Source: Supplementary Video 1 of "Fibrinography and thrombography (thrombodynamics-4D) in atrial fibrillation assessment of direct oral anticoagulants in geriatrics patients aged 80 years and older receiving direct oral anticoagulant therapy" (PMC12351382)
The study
The authors use the Thrombodynamics-4D analyzer to examine fibrin formation and thrombin generation in human plasma: normal pooled plasma spiked with rivaroxaban, apixaban or dabigatran, and samples from patients aged 80 or over taking these anticoagulants.

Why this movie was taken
The videos accompany the description of the assay and its parameters. Platelet-poor plasma, with contact activation inhibited and phospholipid and calcium added, lies unstirred in a thin cuvette at 37 °C. An insert with tissue factor immobilized on its surface is placed in the cuvette. This single grayscale panel appears to be the dark-field red-light (625 nm) channel, where brightness reports light scattered by fibrin; thrombin is read separately by fluorescence. The sample and drug, if any, are not stated. The assay takes images once per minute for 1 hour; the movie's own timing and scale are not given.

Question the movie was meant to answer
Where and when does the light-scattering signal change in the plasma, and how does its spatial pattern develop?

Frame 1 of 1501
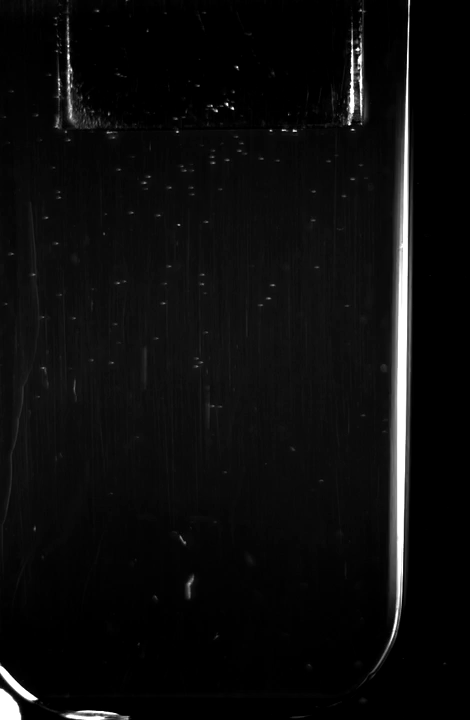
The plasma is still liquid: it stays dark right up to the lower edge of the insert, with no continuous scattering layer there that would report a fibrin network. Fibrinogen is dissolved and scatters little light, whereas polymerized fibrin fibres scatter strongly. The scattered specks and the bright insert and cuvette edges are already present, so they should not be counted as clot.

This cell-free system imitates a damaged vessel wall. Tissue factor, normally kept outside the bloodstream, is fixed to the insert, presumably on the end facing the plasma. There it should bind factor VIIa and activate factors X and IX. Factor Xa with Va, on the added phospholipid that stands in for activated platelet membrane, converts prothrombin to thrombin, which cleaves fibrinogen into polymerizing fibrin.

In unstirred plasma, growth away from the surface is known to rely on diffusing factor IXa and on thrombin feedback through factors XI, VIII and V, opposed by antithrombin and other inhibitors. Rivaroxaban and apixaban block Xa, and dabigatran blocks thrombin, so either class could delay or slow clotting; whether this sample contains a drug is unknown. With contact activation inhibited, fibrin arising far from the insert would suggest a trigger other than the immobilized tissue factor.

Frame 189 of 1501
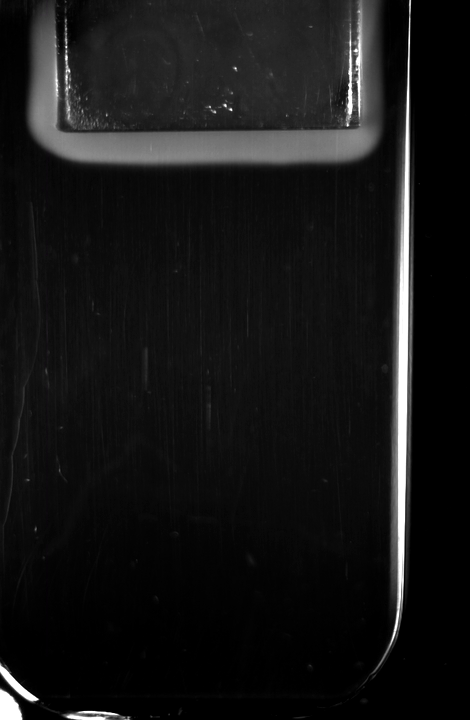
Tissue factor on the insert has started coagulation, and fibrin is now growing outward as a continuous layer bound to the insert. Suspended specks clear within the first few frames, as expected in liquid plasma; then, after a brief lag (about 25 frames), fibrin appears as a thin line along the lower edge. It thickens quickly at first, then more slowly and nearly steadily. The early burst probably reflects factor Xa and thrombin made at the surface. As the front leaves tissue factor behind, diffusing IXa and thrombin feedback probably take over, with inhibitors limiting their reach.

Weaker scatter starts on the insert's face almost together with the lower edge, as separate patches away from its borders, before fibrin lines the sides. Spread from the end would have lit the borders first, so the thin plasma film there was probably triggered in place, perhaps by tissue factor on the face. In related work the plates are coated at one end (PMC12758956), which could include some of the face. The sides then gain their own layer, and the front rounds the corners, as expected for diffusive spread.

The distant plasma stays dark, so there is no sign of spontaneous clotting. Growth this prompt doesn't reveal whether a drug is present.

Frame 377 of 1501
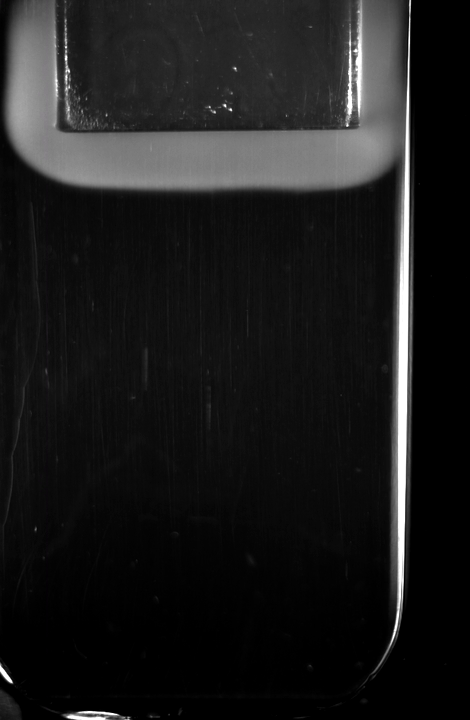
Fibrin formation keeps propagating as a connected front: the layer below the insert nearly doubles in thickness, and the newly clotted plasma reaches a scatter level similar to the older clot. Behind the front, most local fibrinogen has probably already polymerized, while the retained scatter gives no sign of lysis.

The front advances by almost equal steps, slowing only slightly. Simple spreading of enzyme made at the insert would be expected to slow more clearly, so this favours renewed thrombin generation near the front, probably sustained by diffusing IXa and factor XI feedback, though thrombin itself isn't visible here. Antithrombin presumably keeps the active zone narrow, consistent with the sharp boundary.

The side layers grow by about as much as the lower layer, and the corners broaden into smooth arcs, as expected when the same reaction spreads equally in all directions. On one side fibrin reaches the cuvette wall, so growth there is now limited by available plasma. The distant plasma remains unclotted, arguing against a second trigger.

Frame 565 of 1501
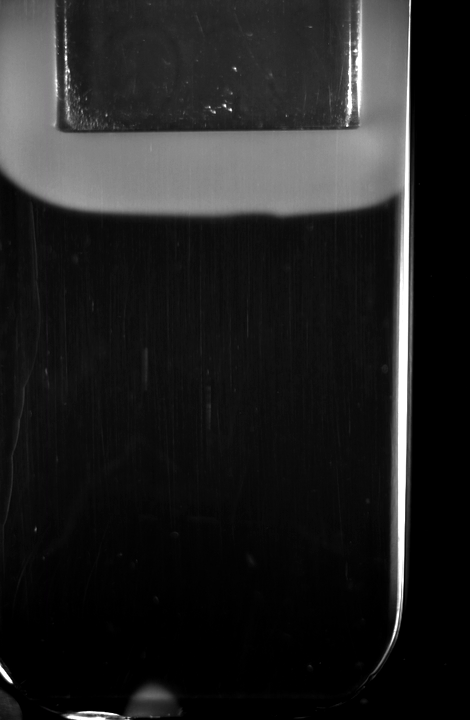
A second, separate site of coagulation has started at the bottom of the cuvette. A faint patch appears early in the interval and grows steadily into a dome of scatter, as expected for fibrin spreading from a local trigger. This overturns my earlier view that there was no second trigger. Dark, unclotted plasma still separates it from the insert-bound clot, so it isn't an extension of that front. Factor XIIa or XIa from incompletely blocked contact activation at the wall, or procoagulant vesicles resting there, could have started it; the frames can't tell these apart. Its upper edge soon advances about a quarter faster than the main front, so the plasma supports propagation from either trigger, and the dome does not need tissue factor from the insert to keep pace.

The insert-bound front keeps advancing at a nearly constant, slightly slower rate, consistent with continuing thrombin generation. Fibrin now fills the visible plasma beside the insert on both sides, leaving downward growth as the main direction. The older clot keeps its scatter, with no visible lysis.

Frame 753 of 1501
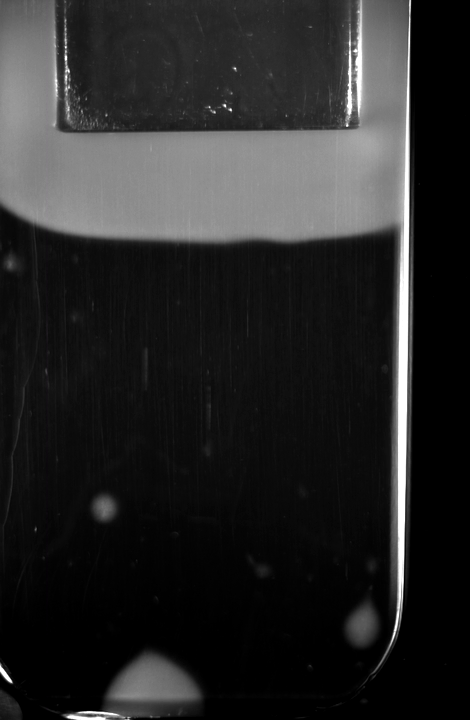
Coagulation is now starting at several scattered sites in the bulk plasma. A focus near the side wall low in the cuvette appears first, then a rounder one farther in, then others, including one just ahead of the main front. The earliest foci lie far from the insert, so diffusing insert-derived factors are an unlikely cause.

The larger foci sink as they grow, the lowest trailing a tail upward, and the rounder one also drifts sideways. They may be fibrin gels denser than the surrounding plasma, but the sideways motion suggests that slow plasma flow carries them too; either way the plasma around them must still be liquid. Their movement suggests suspended triggers, such as procoagulant vesicles or traces of activated factor, and weakens my earlier wall-contact explanation as a general cause; the thin cuvette's front and back faces can't be excluded. In other thrombodynamics work, such spontaneous clots are read as a sign of hypercoagulability (PMC12758956), and factors IXa or XIa added to normal plasma give similar isolated centres (PMC3909194).

The bottom dome widens about as fast as the main front advances, but rises faster and gains a pointed top. It rests on the bottom, so sinking alone can't explain the point; slow flow around it might. The insert-bound front continues nearly steadily, probably through the same thrombin feedback.

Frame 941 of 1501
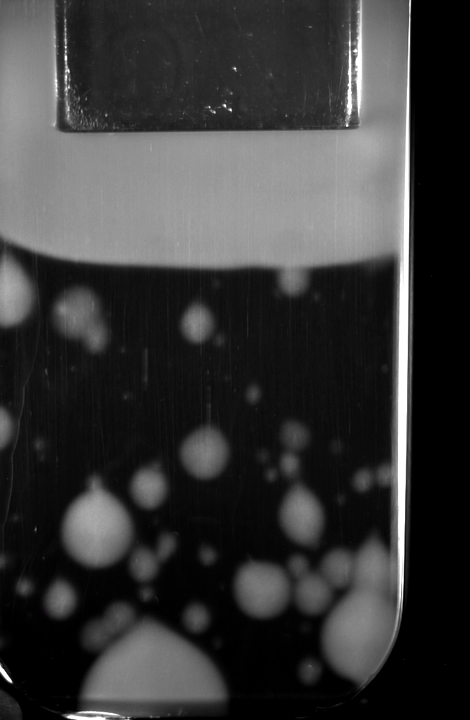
Spontaneous clotting now dominates the change: many new foci switch on throughout the plasma, most densely in its lower half, while earlier ones grow into round or teardrop-shaped fibrin clots. Their staggered appearance suggests that separate procoagulant seeds cross the activation threshold at different times, as feedback overcomes inhibitors locally. Simultaneous activation of the whole plasma would instead brighten the dark gaps, which still look unclotted.

The larger clots' radii grow by nearly as much as the main front advances, so propagation probably uses similar feedback whichever trigger starts it. Neighbouring clots begin to touch or overlap, and the front reaches a focus just below it; elsewhere it remains sharp and keeps its speed, so thrombin generation at the front shows no sign of fading.

Just over half of the new foci sink as they enlarge, several also drifting sideways, and many keep pointed tops. About a third, including a fainter one below the front, barely move even while tiny. My suspended-trigger explanation therefore doesn't fit every focus: some may be anchored to a cuvette face. The fainter clot may also occupy less of the plasma's depth.

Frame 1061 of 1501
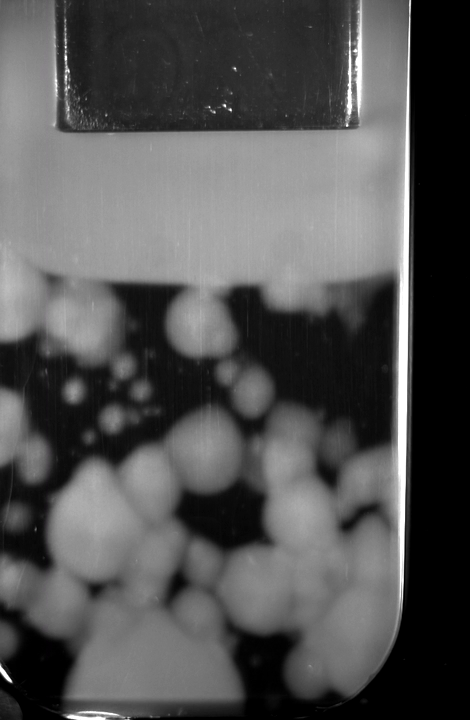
Spontaneous clots are now expanding until they meet, so fibrin from many separate triggers forms a nearly continuous, lumpy mass in the lower plasma. The pockets between them stay dark and so still look unclotted. Some contacts may be overlap at different depths rather than fusion. The insert-bound front keeps advancing and meets the clots just below it, but stays sharp where it faces liquid plasma. From here its position partly reflects merging as well as tissue factor-driven growth.

Most new small foci in the upper dark zone drift downward as they grow, which supports suspended triggers, while a few new foci elsewhere hold their position from the start and may be anchored. Many larger clots, including ones that trailed tails, now enlarge almost in place. They have probably grown thick enough to span the thin cuvette and stick to its faces, since some stopped before touching a neighbour. A stationary clot therefore needn't have started on a face, although one that is still while tiny probably did. Fibrin scatter persists, with no visible lysis.

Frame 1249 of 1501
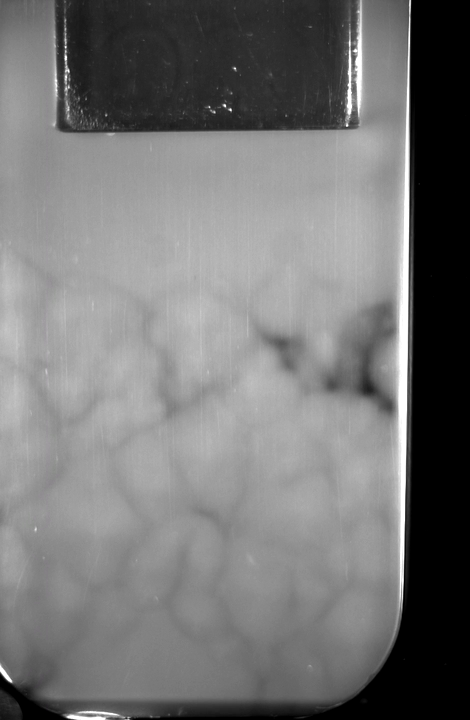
Fibrin formation has consumed nearly all the liquid plasma. Clots grow toward one another from every side, and new small foci start inside the shrinking pockets, so most gaps close quickly. The remaining narrow gaps then brighten more gradually, probably because thrombin and activated factors diffuse in from fibrin on both sides.

Where clots meet, darker seams persist but fade, outlining each trigger's territory. This suggests that most contacts are abutting fibrin domains, rather than the overlap at different depths I raised earlier. The seams probably hold sparser or later-formed fibrin, or gaps through part of the depth.

The insert-bound clot advances only a little before its front disappears into the spontaneous clots, so it no longer measures tissue factor-driven growth. The last sizeable liquid pocket, by the side wall just below that front, contains curled, hook-shaped fibrin, probably young gel bent by slow drift, before it too begins to fill. Existing fibrin keeps its scatter, with no visible lysis.

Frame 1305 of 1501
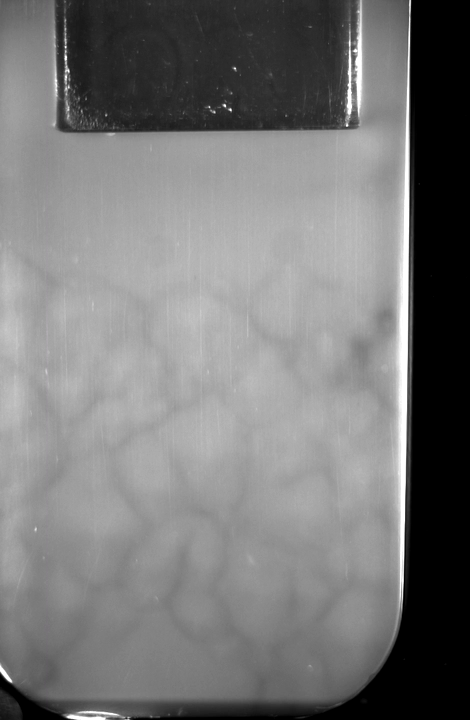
Fibrin formation is nearly complete: the last sizeable pocket of plasma, by the side wall, now clots mostly in place. Its outline moves little while the dark interior gains scatter, and no distinct new foci appear. It doesn't fill evenly. The darkest corner, along the pocket's lower edge, fills fastest and soon nearly matches the fibrin around it, whereas a hazier patch higher up and a spot right by the wall fill slowest and leave the faint remnant. Thrombin and activated factors probably diffuse into the liquid corner from thick clot beside it and polymerize its fibrinogen quickly. The hazy patch already held some fibrin, perhaps a sparse gel or a thin layer that must still thicken through the cuvette depth. The narrow gap beside the pocket shrinks to a seam.

Elsewhere some seams soften, but many persist with little further change. Liquid gaps would be expected to fill as this pocket did, so the lasting seams are more likely sparser or differently structured fibrin, which makes the partial-depth gaps I suggested less likely. The domains no longer drift, consistent with a largely continuous gel held by the cuvette. With little fibrinogen probably left, stable scatter would not show whether thrombin persists. There is still no visible lysis.

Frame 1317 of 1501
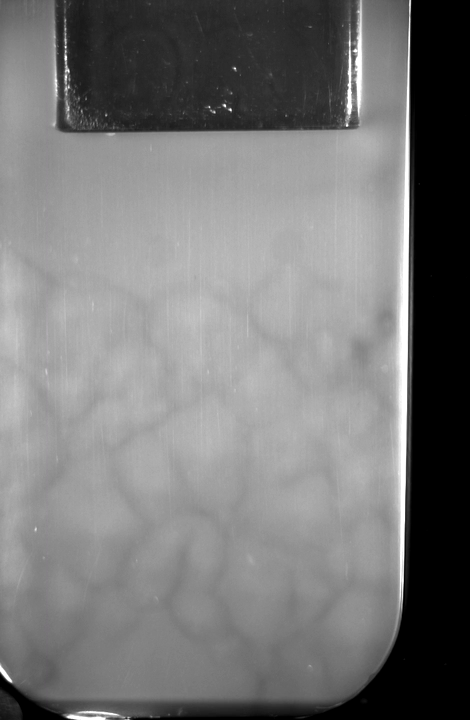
Fibrin formation has almost stopped, with only the remnants of the side-wall pocket still clearly gaining scatter. The dark core and the dimmer plasma just below it fade slightly without their edges moving, so the remaining fibrinogen there is probably polymerizing in place, or the fibrin is filling in through the cuvette depth. The slow pace fits a reaction running out of fibrinogen, though inhibition of the remaining thrombin by antithrombin could also contribute.

Right beside the wall, a small paler centre within a darker rim gains scatter at about the same rate as the core. It is probably a small fibrin domain bordered by plasma that is clotting late, rather than a finished seam.

The seams and domains otherwise hold their position and contrast, as expected for a set gel. This is consistent with the seams being lasting differences in fibrin structure, but the interval is too short to test that strongly. There is no visible lysis or retraction; without platelets, retraction would not be expected.

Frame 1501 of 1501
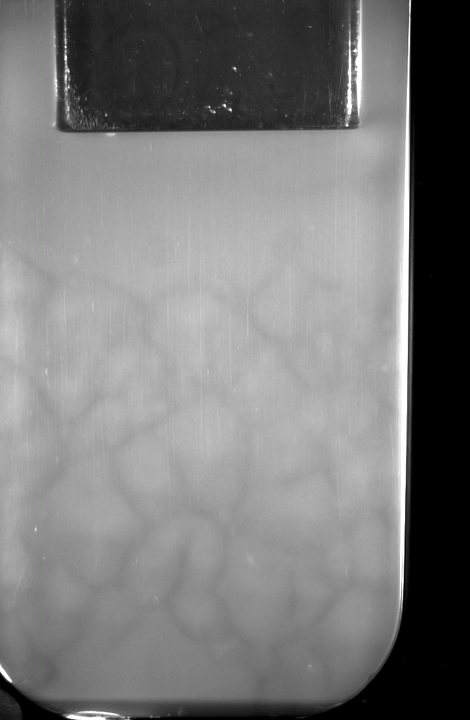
Fibrin formation reaches its plateau. The last side-wall remnant gains scatter mainly in the first half of the interval, nearly matches the fibrin around it shortly before halfway, and then stays almost steady. The dark-rimmed spot beside the wall fades along with it and levels off slightly dimmer than its surroundings, as expected for the last plasma to clot. Most of the accessible fibrinogen has probably now polymerized, although scatter can't show whether thrombin or factor XIII is still active.

The other seams stay in place and soften only slightly, even though this interval is much longer than the last. This strengthens the view that they are lasting differences in fibrin density or fibre structure where separately triggered clots met. The smooth insert-bound layer above and the patchwork below therefore preserve the history of two kinds of initiation: one continuous front from tissue factor and many spontaneous foci. No lysis is visible by the end. The sample's drug status can't be inferred from this pattern alone.

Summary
Immobilized tissue factor starts coagulation, presumably through factors VIIa, Xa and thrombin, and fibrinogen polymerizes into light-scattering fibrin. The movie has no clock. If its 1,501 frames span the one-hour assay, 25 frames equal about one minute, but that is unverified, so frame numbers are used here.

Plasma is liquid at frame 1. Fibrin appears at the insert's lower edge, and in patches on its face, by about frame 25; by frame 189 it also lines the sides. This layer advances as one sharp front that slows early and then keeps a nearly constant speed to about frame 941, which fits continuing thrombin feedback, though thrombin isn't imaged. By frame 565, a separate clot has begun at the cuvette bottom. Spontaneous foci appear in bulk plasma by frame 753 and multiply by frame 941; many sink and some drift sideways as they enlarge. By frame 1249, most have met each other and the insert-bound clot. The last side-wall pocket nearly fills by frame 1305 and plateaus later, leaving a stable, seamed gel without visible lysis at frame 1501. The paper's two companion movies show the same two modes: an insert-bound front, then separate foci that merge.

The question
The movie answers the spatial question clearly, but timing only partly, because its clock must be inferred. Fibrin scatter rises first against the insert (by frame 189) and spreads outward as a continuous layer (frames 377 and 565). It then rises independently at the cuvette bottom (frame 565) and at scattered foci (frames 753 and 941), most densely in the lower plasma. Fibrin domains expand and meet (frames 1061 and 1249), then remaining gaps fill (frames 1305 to 1501). After roughly frame 1061, the front no longer measures tissue factor-driven growth alone. The movie doesn't show thrombin, the cause of the foci, or any drug effect.

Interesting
1. Many foci start late, far from the insert, while the front still propagates. They could reflect procoagulant vesicles, traces of XIa or IXa, or incompletely blocked contact activation. In other work, IXa or XIa added to normal plasma gave isolated centres, VIIa gave uniform clotting, and high-speed centrifugation removed spontaneous clots (PMC3909194). I'm confident they start independently, but unsure why. Replicates after such centrifugation, with anti-tissue factor or XIa-blocking antibodies, or with more contact inhibitor could separate these causes here.

2. Many clots sink while growing, some also drift sideways, and about a third of the foci hold still from the start; larger moving clots later stop. Gel denser than plasma, slow plasma flow, and sticking to the cuvette faces could each contribute. In one companion movie some clots drift upward while others sink, so weight alone is unlikely to explain every path. The movement is clear; its causes are guesses. Horizontal cuvettes, density-matched plasma, tracer particles and depth-resolved imaging would test this.

3. Darker seams persist where fibrin domains meet, while the last pocket fills. They could be sparser or differently structured fibrin formed where fibrinogen was depleted. I'm moderately confident they mark territories, less so about structure. Labelled fibrinogen with confocal or electron microscopy could compare seams with interiors, and added tPA could test lysis.

